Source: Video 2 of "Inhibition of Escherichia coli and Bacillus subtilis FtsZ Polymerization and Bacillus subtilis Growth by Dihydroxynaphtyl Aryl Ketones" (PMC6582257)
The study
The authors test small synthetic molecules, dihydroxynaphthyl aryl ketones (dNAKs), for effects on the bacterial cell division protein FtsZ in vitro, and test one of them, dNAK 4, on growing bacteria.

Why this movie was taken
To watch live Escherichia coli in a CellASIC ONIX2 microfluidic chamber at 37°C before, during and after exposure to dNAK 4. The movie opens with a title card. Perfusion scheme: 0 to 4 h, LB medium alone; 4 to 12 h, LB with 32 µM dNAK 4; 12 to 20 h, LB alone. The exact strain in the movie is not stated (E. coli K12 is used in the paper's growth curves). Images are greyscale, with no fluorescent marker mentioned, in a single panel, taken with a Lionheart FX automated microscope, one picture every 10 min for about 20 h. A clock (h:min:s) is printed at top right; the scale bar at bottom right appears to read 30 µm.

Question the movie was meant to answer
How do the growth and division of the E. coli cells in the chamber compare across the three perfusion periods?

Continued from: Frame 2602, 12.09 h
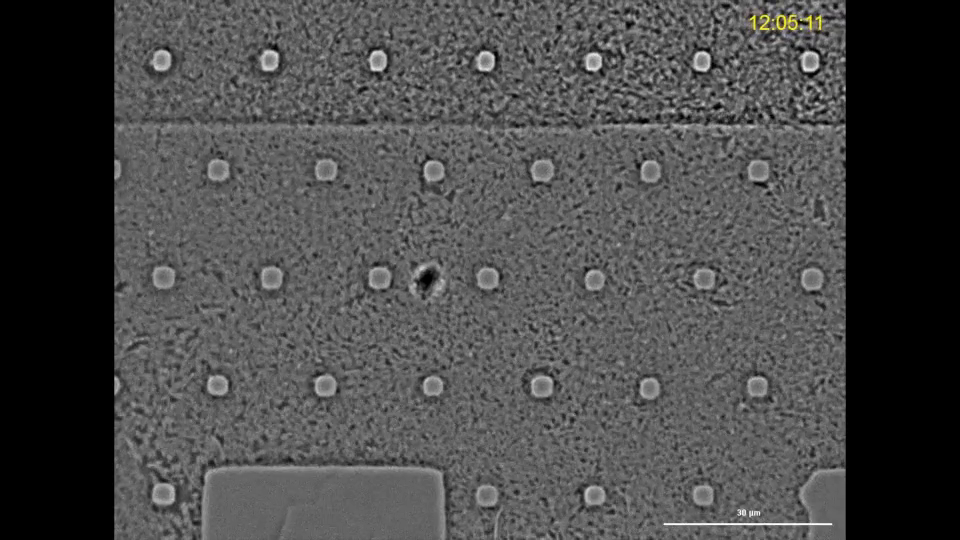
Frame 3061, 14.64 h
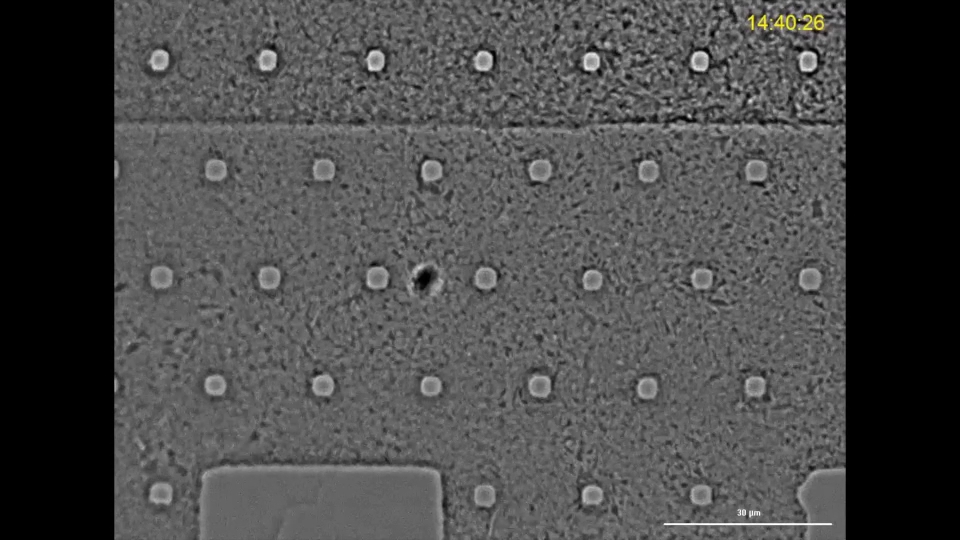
The E. coli stay jammed in place after the return to LB, with no visible burst of growth in the first 2 h 40 min. Their only clear advance is in the lower left corner, where many of the last separable rods of about 2 to 4 µm give way to finely packed, shorter-looking cells from about 13 h 45 min, probably through continued division plus crowding from neighbours. A few gaps beside the corner pillar stay open.

Elsewhere the bacteria are nearly static: the fan of cells by an upper pillar and a thin line left of the dark body hold their places for much of the interval. Rapid growth should push such neighbours apart, so the crowd is probably growing slowly for lack of space and nutrients, unless new cells escape by stacking or washing out.

Filaments do not accumulate, and the few lines barely lengthen. The smoother look on the left at the end varies with focus and is no evidence of lysis. Without visible inhibition beforehand, this stillness cannot test recovery from dNAK 4.

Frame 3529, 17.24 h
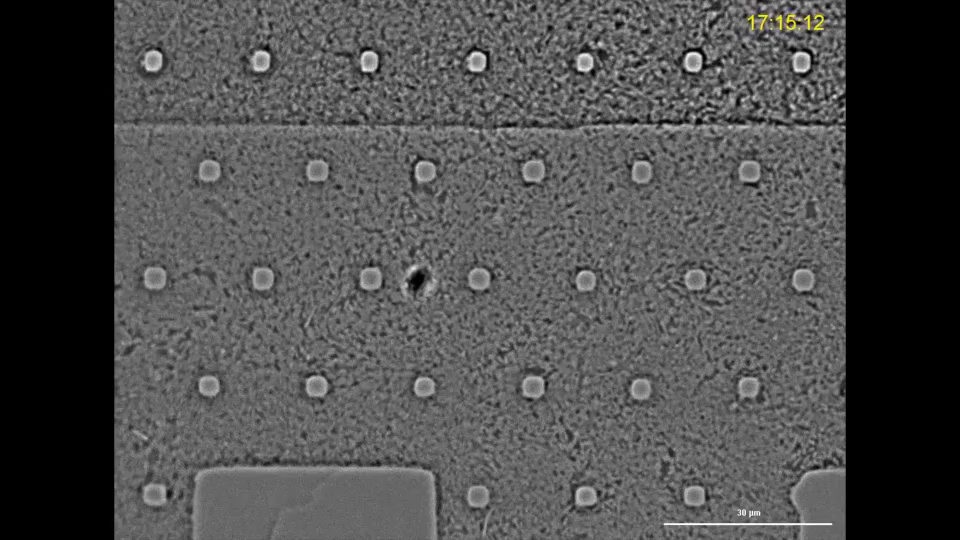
The E. coli remain a jammed, nearly static population 5 h 15 min after the return to LB, with no burst of growth and no visible die-off. Cells look bright here and the spaces between them dark, and single cells in the crowd are hard to follow. Larger features, such as the thin rod left of the dark body and the curved dark gap beside a pillar, largely keep their places, apart from a small shift of the whole field. Sustained rapid growth would be expected to displace them, so most cells are probably growing slowly or have stopped, limited by space and nutrients. Turnover between stacked layers would be difficult to see.

A bright, thin rod about 3 µm long stays visible in the lower left corner, turning slightly but neither lengthening nor dividing, as a non-growing or tilted cell would. Its brightness alone does not show damage.

Filaments still do not accumulate. The same stillness began before dNAK 4 was withdrawn, so it is better explained by crowding than by a lingering drug effect, though it cannot exclude one.

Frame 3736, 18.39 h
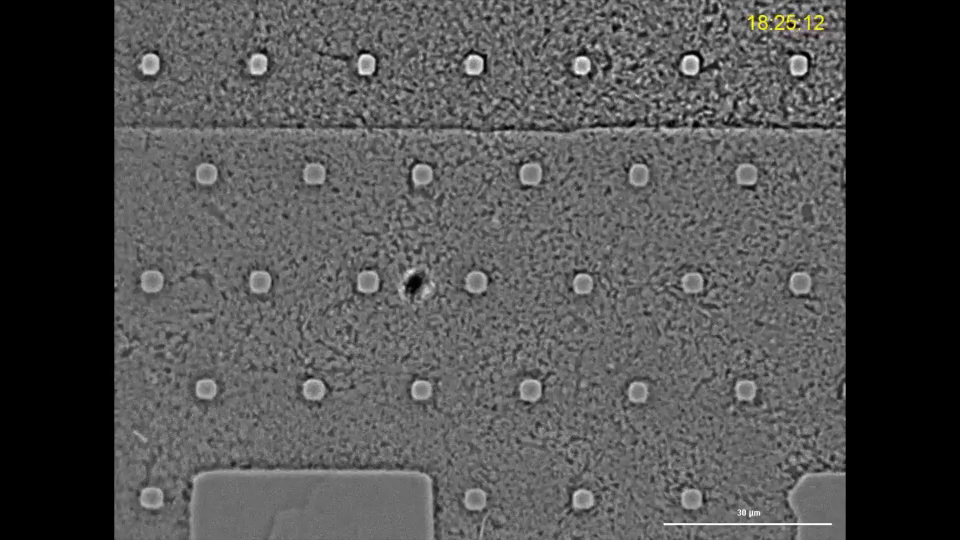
The E. coli remain a jammed, nearly static crowd more than 6 h after the return to LB, with no growth burst and no visible mass lysis. The curved rows of cells below and left of the dark body keep their arrangement for 70 min, apart from a small shift of the whole field. Sustained LB-rate growth would cover two to three generations in that time and should push these neighbours apart, so most cells are probably dividing slowly or in stationary phase.

The exception is the lower left corner, where the remaining gaps mostly fade into finely packed cells, probably through slow division or rearrangement, though softer focus could contribute.

Beyond the step, a dark line of roughly 7 µm becomes distinct beside a pillar from about 17 h 40 min and persists. Cells are brighter than their surroundings here, so the dark line is a gap opening between cells and the pillar, not a filament. It shows a small shift in packing and says nothing about division.

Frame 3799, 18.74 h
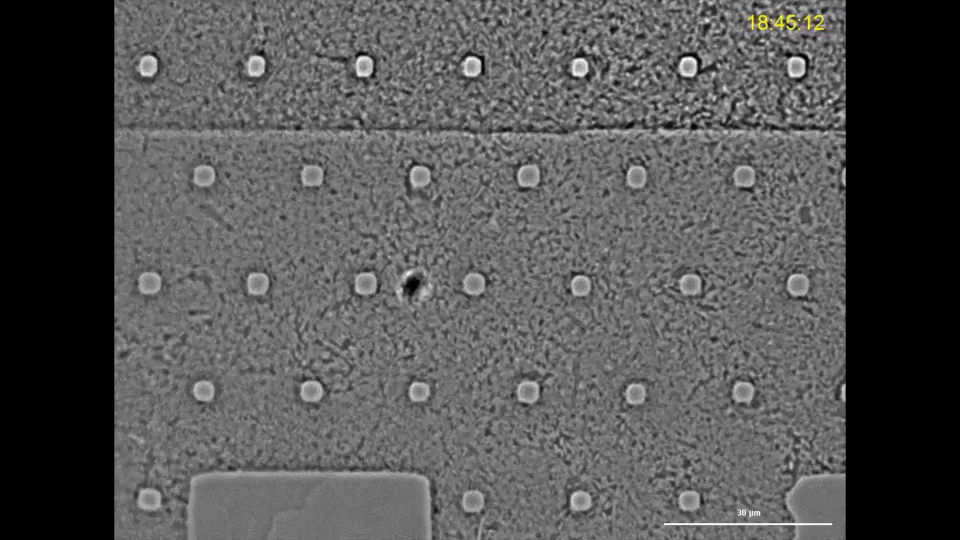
The E. coli remain a jammed, nearly static crowd 6 h 45 min after the return to LB. Over these 20 min I see no growth burst, no new filaments and no mass lysis. The whole field, pillars included, shifts slightly, so that motion is not the cells pushing on one another.

The dark gap beside the pillar beyond the step keeps its place and roughly its 7 µm length. Growing neighbours would be expected to push in and close such a space, so its persistence fits cells that are growing very slowly there.

The bright, thin rod in the lower left corner fades and partly returns. That is probably a change of focus or tilt, so its fading is no evidence of lysis. The stillness still fits limited space and nutrients, and cannot show whether dNAK 4 left any lasting effect.

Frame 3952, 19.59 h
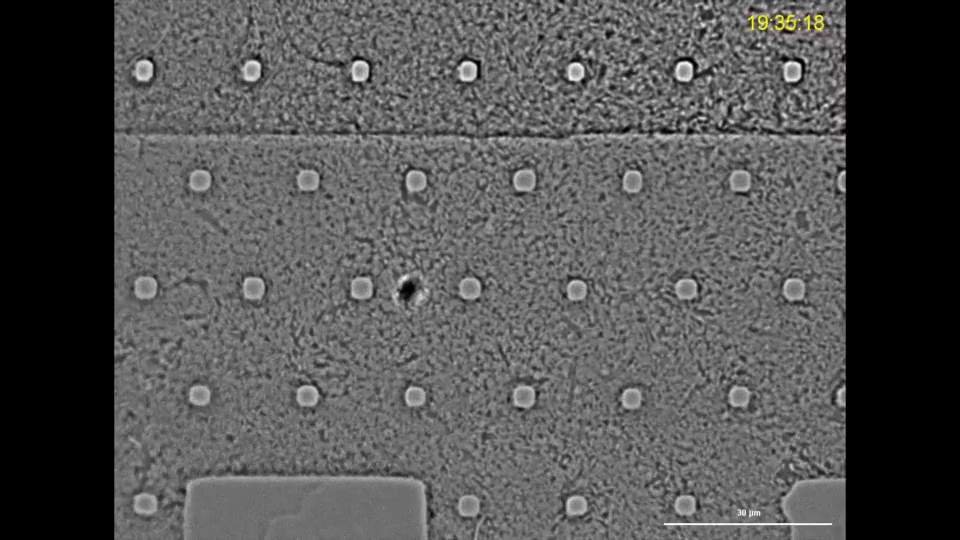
The E. coli remain a jammed, nearly static crowd 7 h 35 min after the return to LB, with no growth burst and no mass lysis. The cells around the dark body largely keep their arrangement for 50 min, apart from a small shift of the whole field, so most are probably growing slowly or in stationary phase.

The dark gap beside the pillar beyond the step neither lengthens nor closes. A faint dark line between two lower pillars also holds its place and is likewise a seam between cells. Neither is a filament, so there is still no sign of cells elongating without division.

Across the three periods, division continued through dNAK 4 without visible filament build-up, so FtsZ probably kept working in most cells. Crowding leaves partial inhibition and recovery unresolved.

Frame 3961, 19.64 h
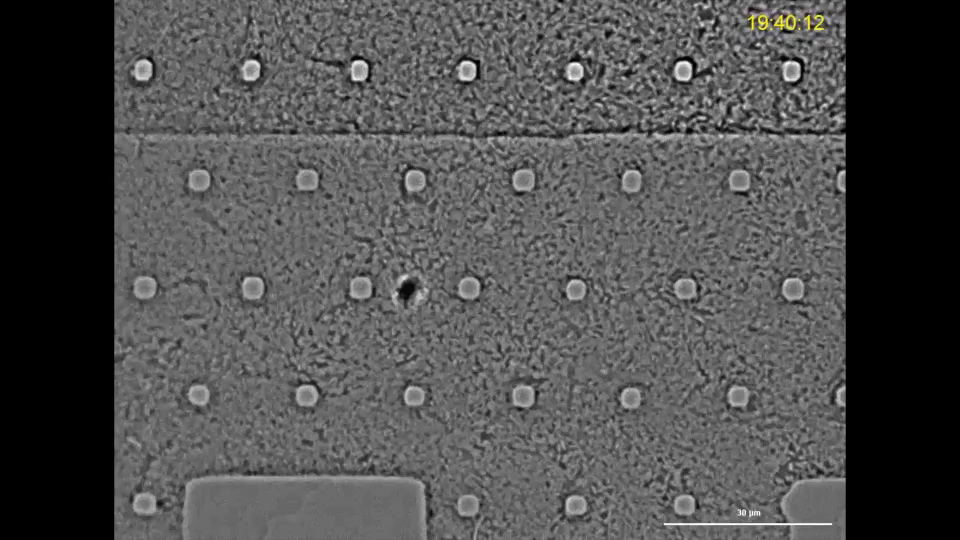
The E. coli stay jammed and nearly static over this 5 min step, 7 h 40 min after the return to LB, with no visible division burst, cell displacement or lysis. The curved row of cells beside the left pillar and the looser rods left of the dark body keep their arrangement. Cells look grainier mainly because focus or compression differs, so this is not a change in their size or health. Even at the LB rate, 5 min would lengthen a rod by only about 12 to 19%, so this step alone is a weak test; the hours of fixed neighbours before it are the better evidence for slow growth or stationary phase.

The dark gap beside the pillar beyond the step and the faint seam between the lower pillars both stay where they were. Spaces that growing cells could have filled remain open, which again points to little net growth.

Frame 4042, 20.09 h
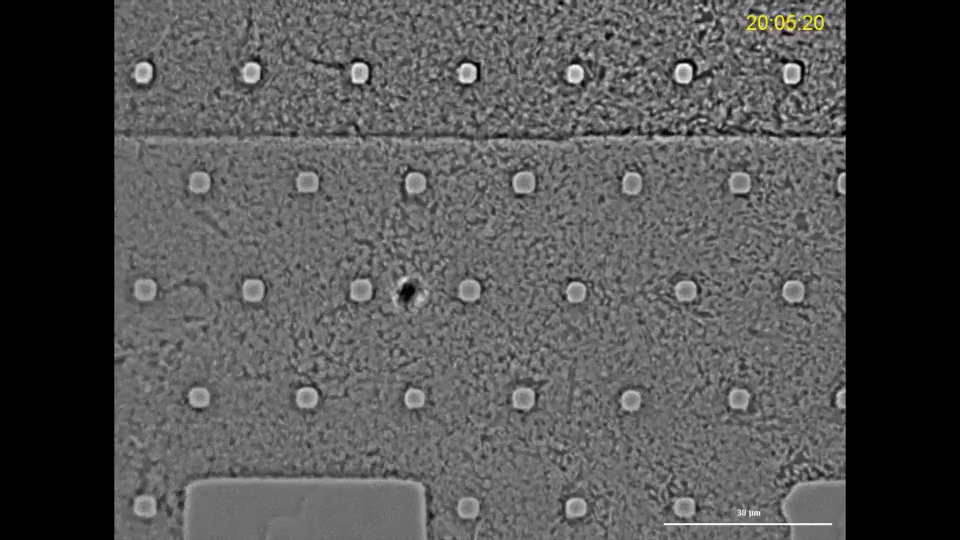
The E. coli remain jammed and nearly static for another 25 min, 8 h after the return to LB, with no burst of division, spread of filaments or mass lysis. At the LB rate this is about one doubling, which should push neighbours apart. Instead, the curved row beside the left pillar and the looser rods left of the dark body largely keep their arrangement. Most cells are therefore probably close to stationary phase, short of space and nutrients. Exchange between stacked layers could still go unseen, and the changing sharpness of the lower left crowd follows focus.

The dark gap beside the pillar beyond the step is neither closed nor clearly widened, as expected if the cells around it are hardly growing. The scheduled LB period thus runs out without a usable test of recovery from dNAK 4.

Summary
E. coli lengthens by inserting wall along its sides and divides where FtsZ filaments form the Z-ring, so blocking FtsZ alone should turn growing rods into filaments. In LB (0 to 4 h), short separate rods, typically 2.6 µm long, were reshuffled by flow or swimming, then multiplied. They closed the crowded zone beyond the step by about 2 h 45 min, while free rods shortened to about 2.2 to 2.4 µm.

During dNAK 4 (4 to 12 h), the population kept expanding. The layer passed the third pillar row by 7 h and closed most ground above the large block by 8 h 40 min. Free rods did not lengthen; their median fell to about 1.8 µm by 7 h, so division was evidently completing. The crowd then jammed between about 9 h 30 min and 10 h 30 min as space, and probably nutrients, ran out.

After the return to LB (12 to 20 h), the crowd stayed jammed and nearly static apart from late filling of the lower left corner. I saw no growth burst, filament build-up or mass lysis.

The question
The movie largely answers it for the drug period: growth and division proceeded in LB and visibly continued through dNAK 4. Between 4.45 and 9.55 h bacteria filled most open ground as short rods, and open ground shrank at least as fast over the first 2 to 3 h of compound as in the last LB hour. The companion movie gives the contrast. Under the same schedule, Bacillus subtilis cells stop shifting and growing within about 1 to 1.5 h of dNAK 4, keep their length instead of forming filaments, and resume growth about 3 h after washout. The compound and delivery scheme can therefore work, and E. coli shows no such arrest. This argues against a complete, lasting block of division or growth at 32 µM.

Partial inhibition is unresolved, because crowding, washout and arriving cells obscure the growth rate and no untreated chamber runs alongside. Recovery is not tested: E. coli was never visibly arrested, and its stillness at 17.24 and 20.09 h began before withdrawal.

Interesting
First, the rods shortened before dNAK 4 arrived and again by 7 h. This could be nutrient-linked control of division size, with crowded cells depleting medium despite perfusion; E. coli cultures are known to shrink on the way to stationary phase (PMC13018629). I am fairly sure they shortened, less sure why, since tilt and stacking mimic it. Segmenting single cells at several flow rates, with a growth-rate reporter, would test it.

Second, a few cells grew without dividing. One lengthened from about 5 µm at 1 h 45 min to about 11 µm at 4.45 h, mostly in plain LB; another went from about 6 to 10 µm under dNAK 4. They look like rare, slow filaments, perhaps from DNA damage and the SOS response. I am fairly confident that they elongated, not why, or whether the compound raised their number. Membrane and DNA stains, FtsZ-GFP and an SOS reporter would help.

Third, dNAK 4 arrested B. subtilis without filaments and left E. coli growing. A pure FtsZ block should have let B. subtilis elongate, so a target beyond division is possible there. In E. coli, poor entry, efflux or weak activity could explain tolerance; benzodioxane-benzamide FtsZ inhibitors do act on efflux-disabled E. coli, and cells lacking tolC became filamentous with one (PMC12937226). Sparse cells beside an untreated chamber, comparing wild type with tolC and outer-membrane-permeable mutants, tracking FtsZ-GFP and measuring intracellular compound, would separate these.

